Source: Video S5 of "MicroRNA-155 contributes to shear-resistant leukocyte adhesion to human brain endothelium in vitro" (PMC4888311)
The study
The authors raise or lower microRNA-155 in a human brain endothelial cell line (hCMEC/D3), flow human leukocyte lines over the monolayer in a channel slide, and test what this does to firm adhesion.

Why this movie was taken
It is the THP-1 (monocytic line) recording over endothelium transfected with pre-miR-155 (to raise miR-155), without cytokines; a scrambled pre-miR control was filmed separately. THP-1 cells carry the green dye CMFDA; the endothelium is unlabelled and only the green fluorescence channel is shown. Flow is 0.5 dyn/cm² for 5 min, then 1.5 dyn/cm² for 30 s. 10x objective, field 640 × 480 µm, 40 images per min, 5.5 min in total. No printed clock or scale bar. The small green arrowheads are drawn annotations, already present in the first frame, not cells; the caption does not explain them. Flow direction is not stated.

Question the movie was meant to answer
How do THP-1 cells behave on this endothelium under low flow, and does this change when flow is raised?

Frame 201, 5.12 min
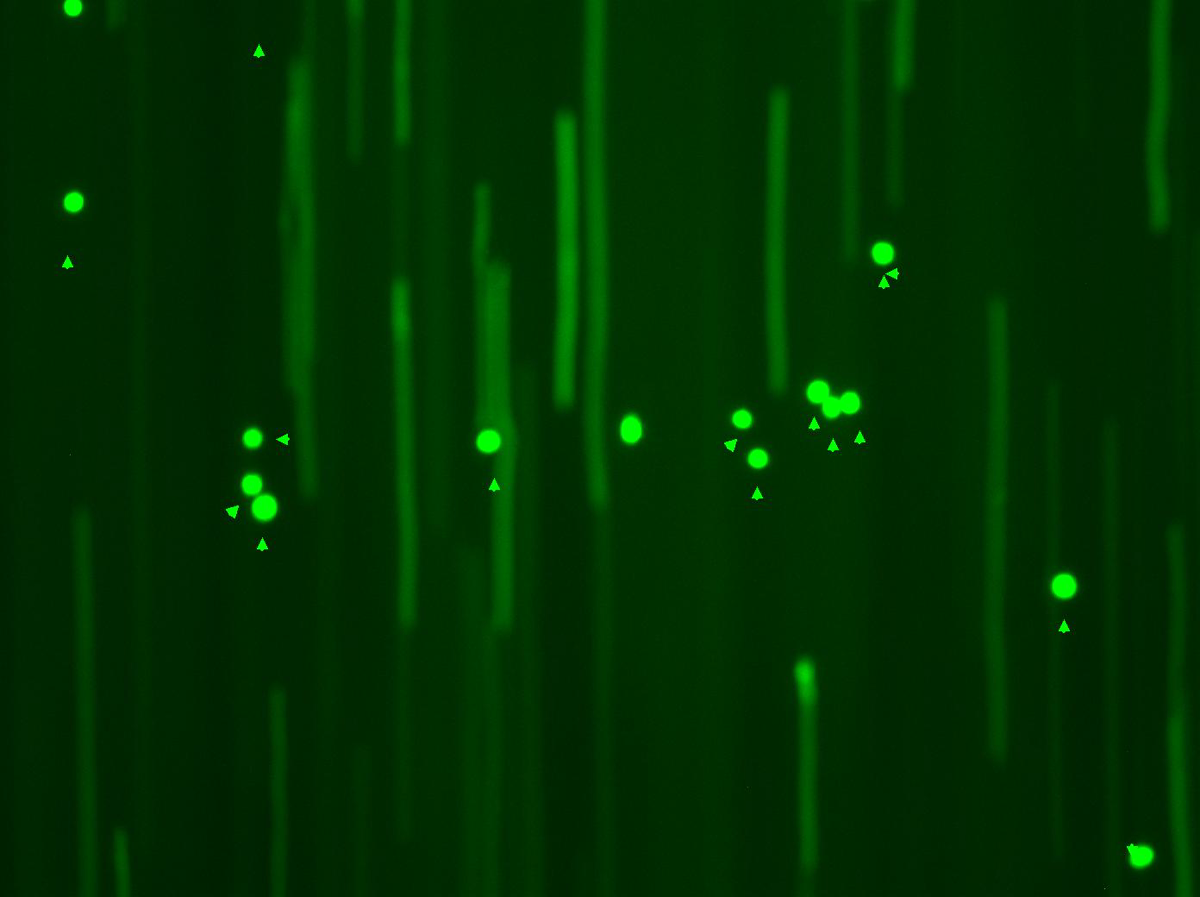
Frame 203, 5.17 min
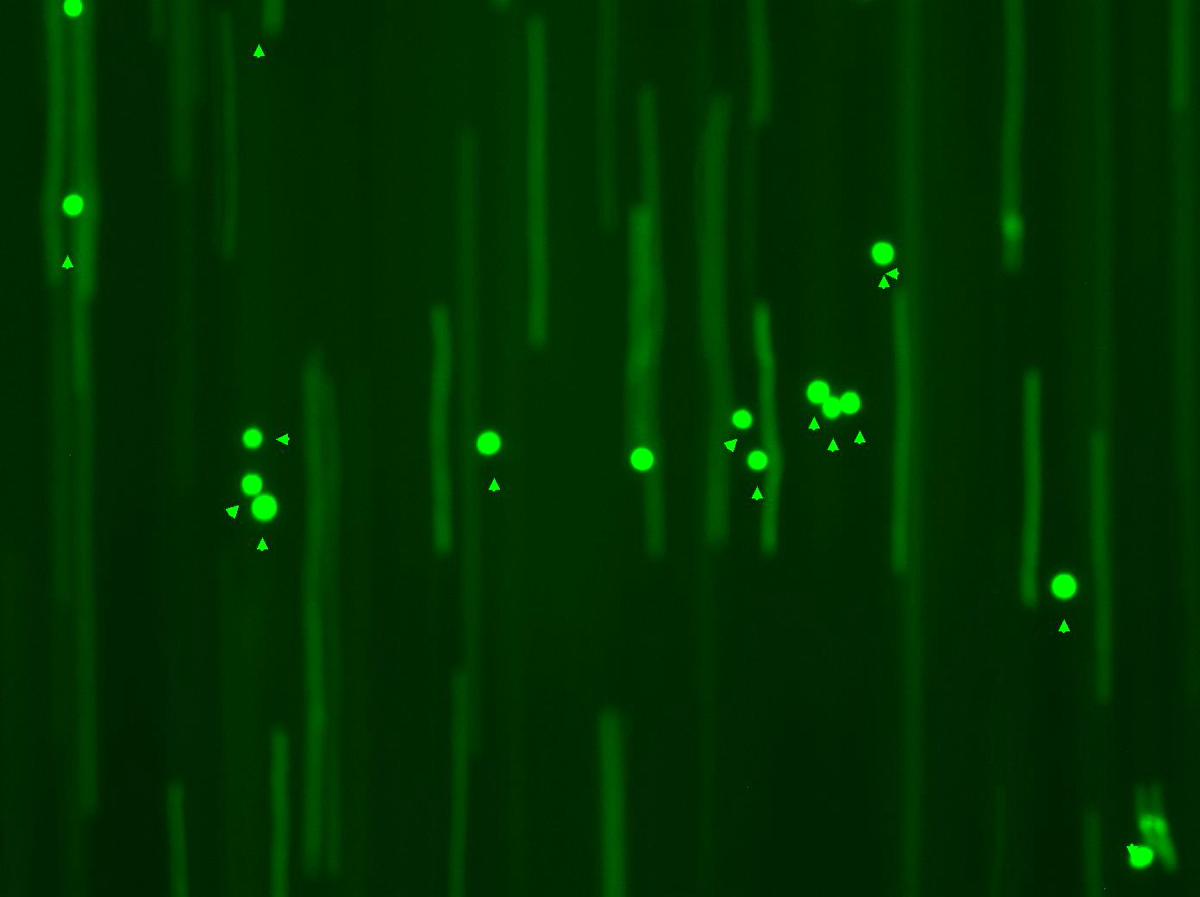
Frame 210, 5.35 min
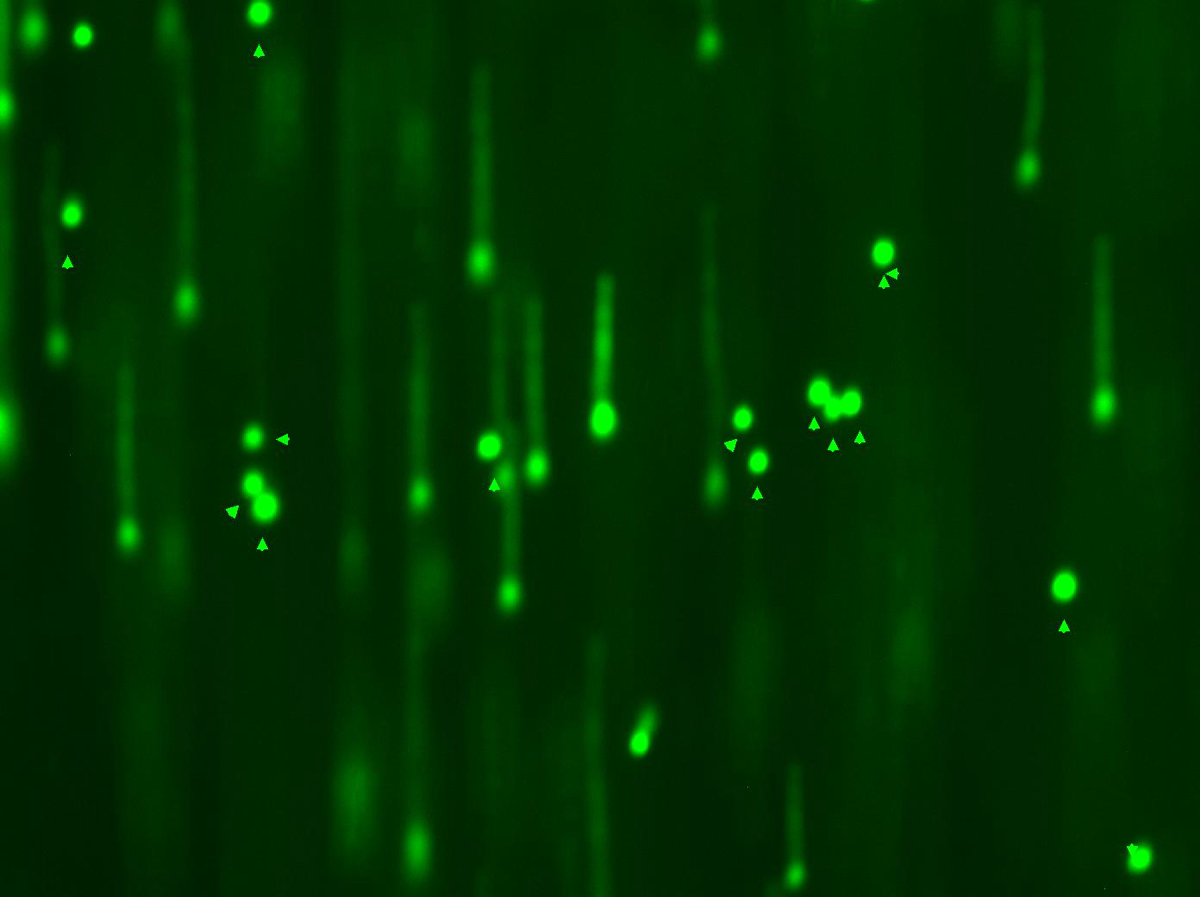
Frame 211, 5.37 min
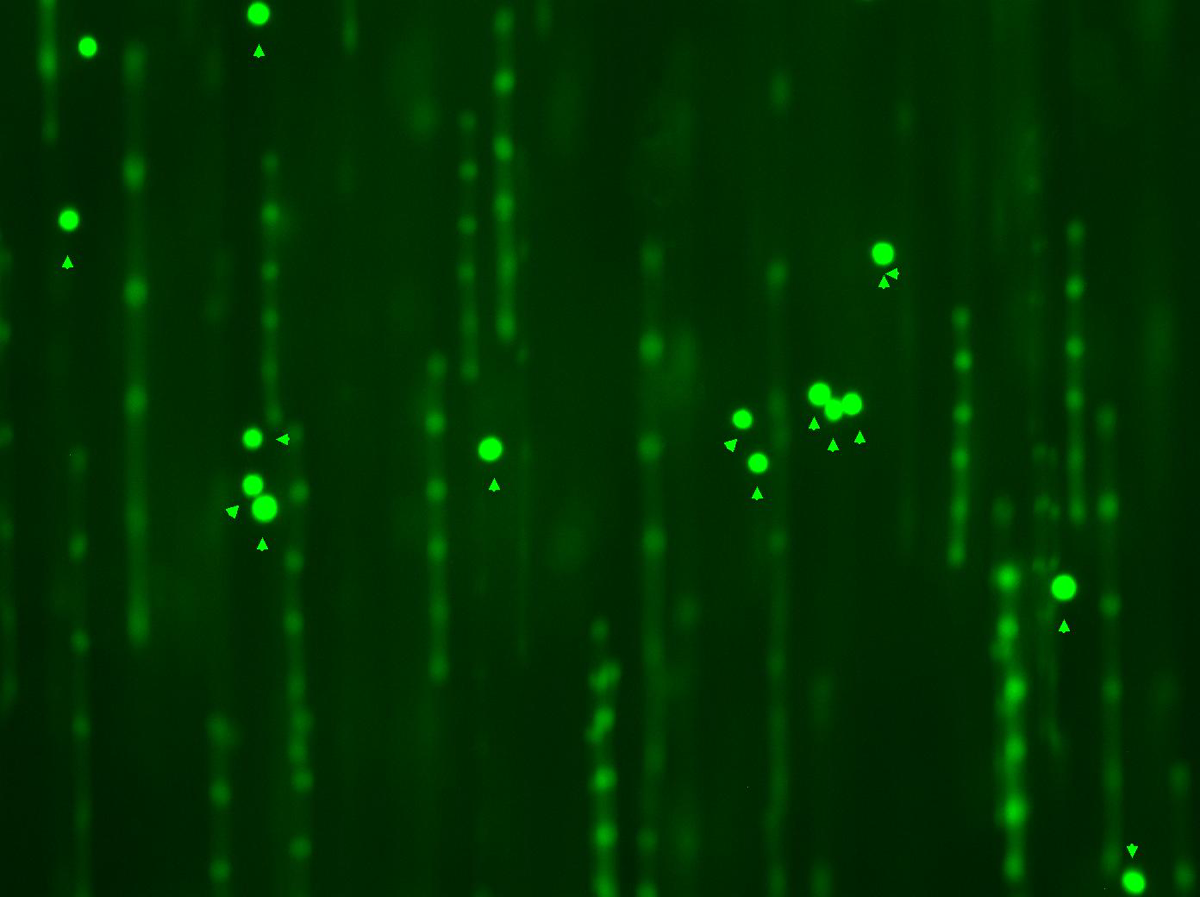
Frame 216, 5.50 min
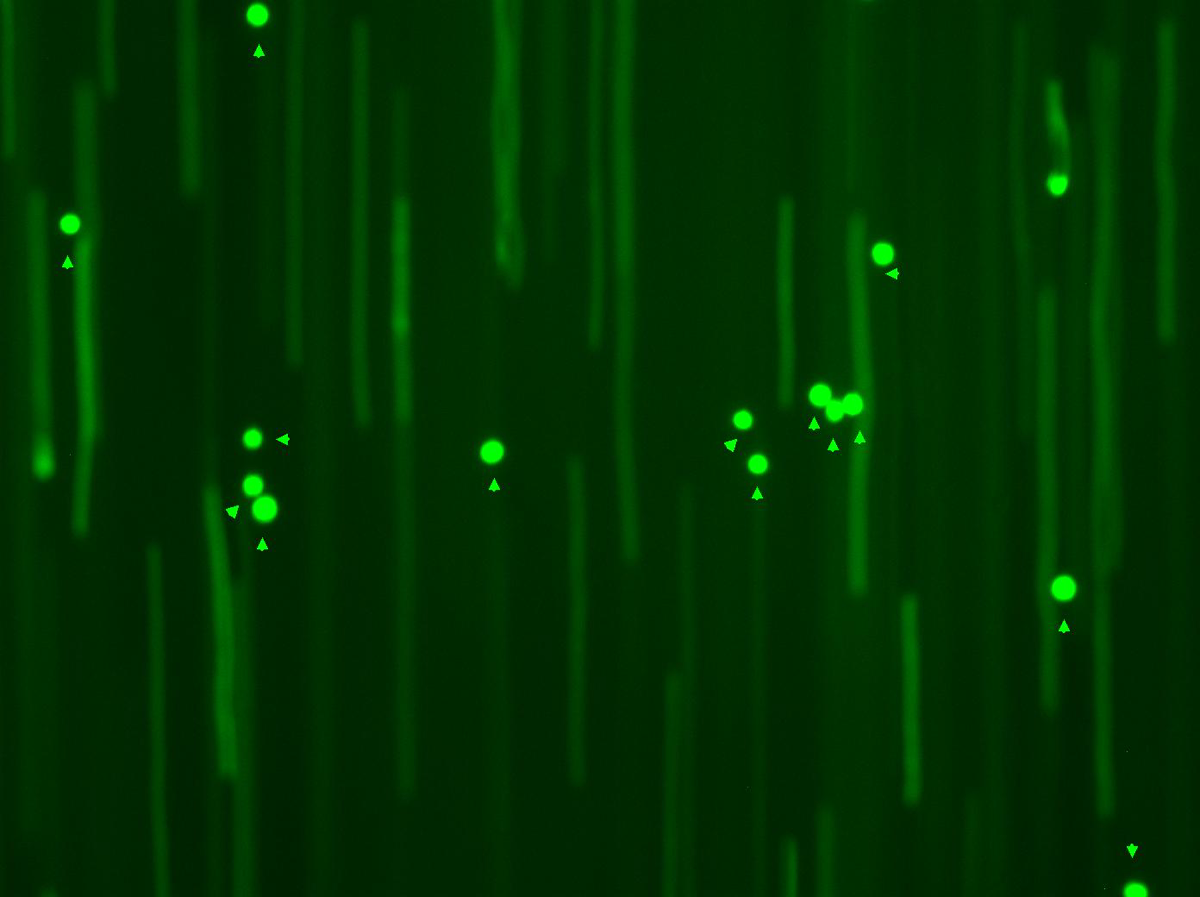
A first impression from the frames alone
The higher-shear challenge may be missing, leaving survival of a jolt as the actual test. Seen: near-focus streaks keep similar lengths past the nominal 5 min step. Nearly all free cells stop together at 5.35 min, flow appears pulsed at 5.37 min, and streaks are not clearly tripled by 5.50 min. Held cells end beside all the arrowheads. Inference: if these arrowheads mark the counted cells, the count may represent adhesion at low shear plus a brief disturbance, instead of resistance to 1.5 dyn/cm². Slow ramping, exposure changes or a timing offset could hide the step.

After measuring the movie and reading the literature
This movie ends before the stronger flow arrives
The clip is said to end with 30 seconds of threefold stronger flow, but flow is unchanged in its last three frames; four of five sister clips show a change like faster flow, only in their last one to four frames, so the arrowed cells had not visibly passed the stronger-flow test when the clip ended.

First, what could not be tested: there is no pump log or raw timestamp, so whether raised flow was applied after the clip is unknown, and no anti-miR movie was opened.

Cells carried near the endothelium draw streaks during each exposure, so faster flow makes longer, dimmer streaks. In the main movie neither happens. Streaks average 148 µm before the nominal step and 133-164 µm in the last three frames. Their contrast there is 0.97, 0.92 and 1.10 of baseline, with mean light at 0.96-1.04 after the jolt. A model passed through the same filter predicts 0.70 at twofold and 0.55 at threefold speed. One frame, 212, at 0.79, would fit a 1.5x rise, but it does not persist.

The measure does find positive cases. In 4 of 5 sister movies contrast falls below 0.5 in the last one to four frames, against 0 of 395 earlier frames across all six movies. Streaks become faint and very long. The falls, to 0.21-0.46, exceed the threefold model, so fewer near-wall cells probably contribute; the size of the rise is not measured. MOESM5, the scrambled partner, shows no change, like the main movie: 2 of 6.

The jolt is not special. All six movies show an interruption at frame 210-211, clearest as a near-stop in four, and where a rise-like change follows it comes 3-6 frames later. The main movie and MOESM5 end 5-6 frames after it. The supplement gives medium only for the high-flow phase, so a fluid switch is the simplest cause (inference).

The first reader was right about the clip. The stronger reading, that the published count measures survival of a jolt, remains untested. In its favour, about 14 arrowheads match about 14 cells in the last, low-flow frame, and arrowhead numbers in the unstimulated movies resemble the plotted means. Against it, five fields were counted, and the printed still for this condition is another, streak-free field.

How much the challenge would matter is poorly measured: 3 of 4 segmented held cells stay in MOESM3, 7 of 7 in MOESM4, 53 of 59 in MOESM12; MOESM13 could not be matched. Losses of that size would not by themselves erase a threefold difference (inference).

What remains is a modest caution about the record. None of the six movies shows 30 s of raised flow; the visible part is zero to four frames. This unstimulated THP-1 pair does not by itself demonstrate shear-resistant adhesion. It does not overturn the paper's counts.

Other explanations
1. Step never applied to this channel, so the count is low-flow adhesion plus a brief stop. For: 2 of 6 movies show no rise; arrowheads match the last low-flow frame; counts resemble the plot. Against: 4 of 6 show a change soon after the same interruption; streak-free Fig. 1a still. About 0.15-0.2.
2. Step hidden by shorter exposure. Against: mean intensity 0.96-1.04, contrast unchanged. Below 0.03; per-frame display rescaling cannot be wholly excluded.
3. Slow ramp. Up to about 1.5x could be missed in a single frame (frame 212, 0.79). Against: last three frames 0.97, 0.92, 1.10; sister changes complete in 1-2 frames. About 0.05.
4. Sister drops are fewer cells (plain medium), not faster flow. For: drops exceed the 3x model (0.21-0.46 v 0.55). Against: very long streaks and near-unchanged mean light. As sole cause about 0.1; as a contributor likely. It would weaken the positive control, but the main movie's unchanged streak length and the model test stand alone.

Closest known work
PMC4888311 (source, opened): states the protocol that this clip does not show in full. PMC5372244 (opened, passages) is the nearest other paper: same microscope set-up, 0.5 then 1.5 dyn/cm² for 30 s, 5.5 min recording, five or ten fields; those passages mention no late or missing step, and its videos were not examined. What is left as new is only the frame-by-frame check that 2 of 6 posted movies end without a visible rise and 4 of 6 show it for 1-4 frames. PMC4155837 and PMC3281875: openings only, not opened, general method relation. No erratum found in three searches of open titles and abstracts.

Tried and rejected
Streak length in raised-flow frames: failed, too few free ends. First synthetic stretch of real frames gave 0.57 but wrapped the image; the drawn-streak model gave 0.55. Detachment rate at the rise: MOESM3 4 held, 3 kept; MOESM4 7 held, 7 kept at the matching tolerance, although an unarrowed cell seen at frame 213 is absent by eye at 214; MOESM12 59 held, 53 kept; MOESM13 62 held, 2 matched, unusable and unexplained (a field shift is my guess; blob totals are 59 to 59). So rates are rough. Blob counts in cytokine movies disagree with arrowheads (41 v 88, 59 v 62). One analysis returned no output. /data listed other1, other10 and other17, which I had not opened; my five opens were used, so I did not read them.

